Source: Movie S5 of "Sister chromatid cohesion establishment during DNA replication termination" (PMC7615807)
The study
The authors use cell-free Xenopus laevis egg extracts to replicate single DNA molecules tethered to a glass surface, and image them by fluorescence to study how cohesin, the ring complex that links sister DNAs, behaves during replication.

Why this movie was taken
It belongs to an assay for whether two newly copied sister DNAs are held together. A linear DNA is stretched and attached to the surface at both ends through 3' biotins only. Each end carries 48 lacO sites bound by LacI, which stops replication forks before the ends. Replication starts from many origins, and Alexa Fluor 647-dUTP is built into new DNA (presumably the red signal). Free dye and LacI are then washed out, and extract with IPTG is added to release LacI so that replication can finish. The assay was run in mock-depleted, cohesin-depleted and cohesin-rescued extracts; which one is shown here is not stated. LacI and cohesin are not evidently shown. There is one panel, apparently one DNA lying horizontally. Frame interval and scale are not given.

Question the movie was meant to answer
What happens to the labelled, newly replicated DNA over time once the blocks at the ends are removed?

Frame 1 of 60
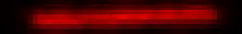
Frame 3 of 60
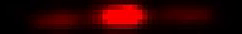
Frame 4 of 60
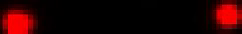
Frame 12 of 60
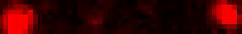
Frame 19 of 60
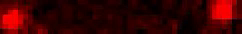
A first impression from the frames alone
Transient central cluster with two dim arms, resolved within one frame: possible short-lived sister linkage. Seen: between the shared taut line (frames 1-2) and two end foci (frame 4), frame 3 shows one saturated cluster with a dim arm toward each anchor. The cluster sits close to the midpoint between the later foci. Known: with only 3' biotins, unlinked sisters should recoil to opposite anchors; topoisomerase II resolves intertwines; topologically bound cohesin can slide off linear DNA ends. Inference: an internal link held both free ends briefly and then gave way, either by decatenation, completion of an unfinished fork pair, rupture, or sisters being pulled through a sliding ring until a free end slipped out. If the link were fixed in sequence, force balance would place it near the middle of the DNA. Two free ends recoiling at once and crossing would also meet at the midpoint, so the central position does not decide between the two.

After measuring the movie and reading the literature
Freed sister DNAs seen together for one frame
In this one molecule, both new DNA copies come loose at their free ends and ball up together mid-way for a single image before snapping back to opposite anchors; the paper already shows this event and labels it as the time the sisters stay together.

What cannot be decided comes first. One image a minute of one molecule, without labelled cohesin, cannot prove that the sisters were physically joined, nor by what. The deciding tests (fast imaging, labelled cohesin, topoisomerase II inhibition) cannot be run on this movie.

The assay leaves each sister anchored at one end only. Once the LacI blocks are lifted and replication reaches the ends, each free end springs back. Unlinked sisters should become two balls at opposite anchors; linked ones should ball up together between them.

What is seen, in 1 of 1 molecule and 1 of 60 frames: a continuous line in frames 1-2; in frame 3 a saturated cluster with 67% of the signal and an arm to each side (18 and 15%); in frame 4 two end foci and an empty centre. The cluster is at x=122.7 and the frame-4 midpoint at 122.2. No frames are duplicated, and no later frame has a central cluster. The arms are 0.68 and 0.55 of the earlier line after correcting for fading; one stretched sister per side predicts 0.5, so the left arm fits poorly. Saturation and unknown gamma limit this measure.

The event is real, and it is the one the authors present. Fig. 3B left is this molecule, and its third row is bracketed as t, the time collapsed sisters colocalized before separating. They measured t in more than 100 molecules per condition: 32% separate within two minutes without cohesin against 3% with preloaded cohesin. Of ten printed strips with a marked t, two last one row, this molecule and a cohesin-depleted one. Movie S6, the one other movie opened, shows merging clusters but no one-frame release.

I think a brief genuine link is likeliest, about 80%. Crossing of unlinked ends, about 12%, gives the same picture, and molecules showing an intermediate are selected; against it, free recoil should be far faster than the interval (inference). 

The nature of the link is untested. Cohesin is favoured by depletion, rescue and the 78% of 50 pairs that part in SDS. Against that, 68% of depleted pairs stay together beyond two minutes, 22% resist SDS, and the extract in this movie is not named. Purified cohesin bridges can slide, but no sliding is visible here.

The closest paper opened is the source itself. Nothing in the observation is left as new; only the cause of release in this molecule is open. Correct observation, reasonable but untested cause, already reported.

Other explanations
1. Unlinked ends caught while crossing: about 12%. For: same geometry and midpoint; not excluded by 1 frame; selection for molecules showing an intermediate favours such captures. Against: free recoil of 26 kb should be much faster than about 1 min (inference, not measured), and both ends must release nearly together. 
2. Residual catenane or unfinished fork pair (a subset of the linked case): about 30%. For: cohesin-depleted molecules still colocalize about 11 min on average and 68% stay together beyond 2 min; 22% of 50 pairs resist SDS; one depleted molecule gives the same one-row picture. Against: 78% are SDS-sensitive; plasmid replication timing is unchanged on depletion; p97 inhibition does not significantly change t (Fig. 4C n=124 and 140). 
3. Sister slipping out of a sliding ring (a subset of the linked case): about 10%. For: purified cohesin bridges slide in trans; printed cohesin moves with collapsed sisters. Against: no cohesin label and no off-centre stage in this movie. 
4. Blended frames or compression: under 5%. The authors' kymogram has the same row; no duplicates, and neither neighbour has a central cluster to blend. Exposure time for this experiment was not found, so blur within one exposure is not formally tested.

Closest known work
PMC7615807 (opened): the source. Same molecule, event and reading, with population statistics; nothing in the observation is left as new, only the unresolved question of what released this molecule. PMC6881171 (opened): purified cohesin bridges two DNAs; permanent bridges resist over 80 pN and slide in trans, reversible ones break at 5-40 pN, bridges appear near the midpoint; no replication or free sister ends. PMC12326010 (opened): TOP2A resolves DNA braids and cohesin blocks it; no replicated sisters. PMC7619401 (opened at passages): replisomes pass through cohesin rings in a reconstituted system; the passages read do not describe this collapse assay.

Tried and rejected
Blend or duplicate-frame artefact: rejected. A two-frame linear fit of the arms gave weights 0.40 for frame 2 and 0.93 for frame 4; frame 4 is nearly dark there, so the second weight is meaningless, and no blend of frames 2 and 4 can produce the bright centre. Central position: does not separate linkage from crossing. Arm brightness: 0.68 and 0.55 against an expected 0.5, rough and equally expected for crossing ends. Identifying S5's extract from fig. S11B third strip: it looks like a different molecule (uneven early rows, both foci persist), so the condition stays unknown.

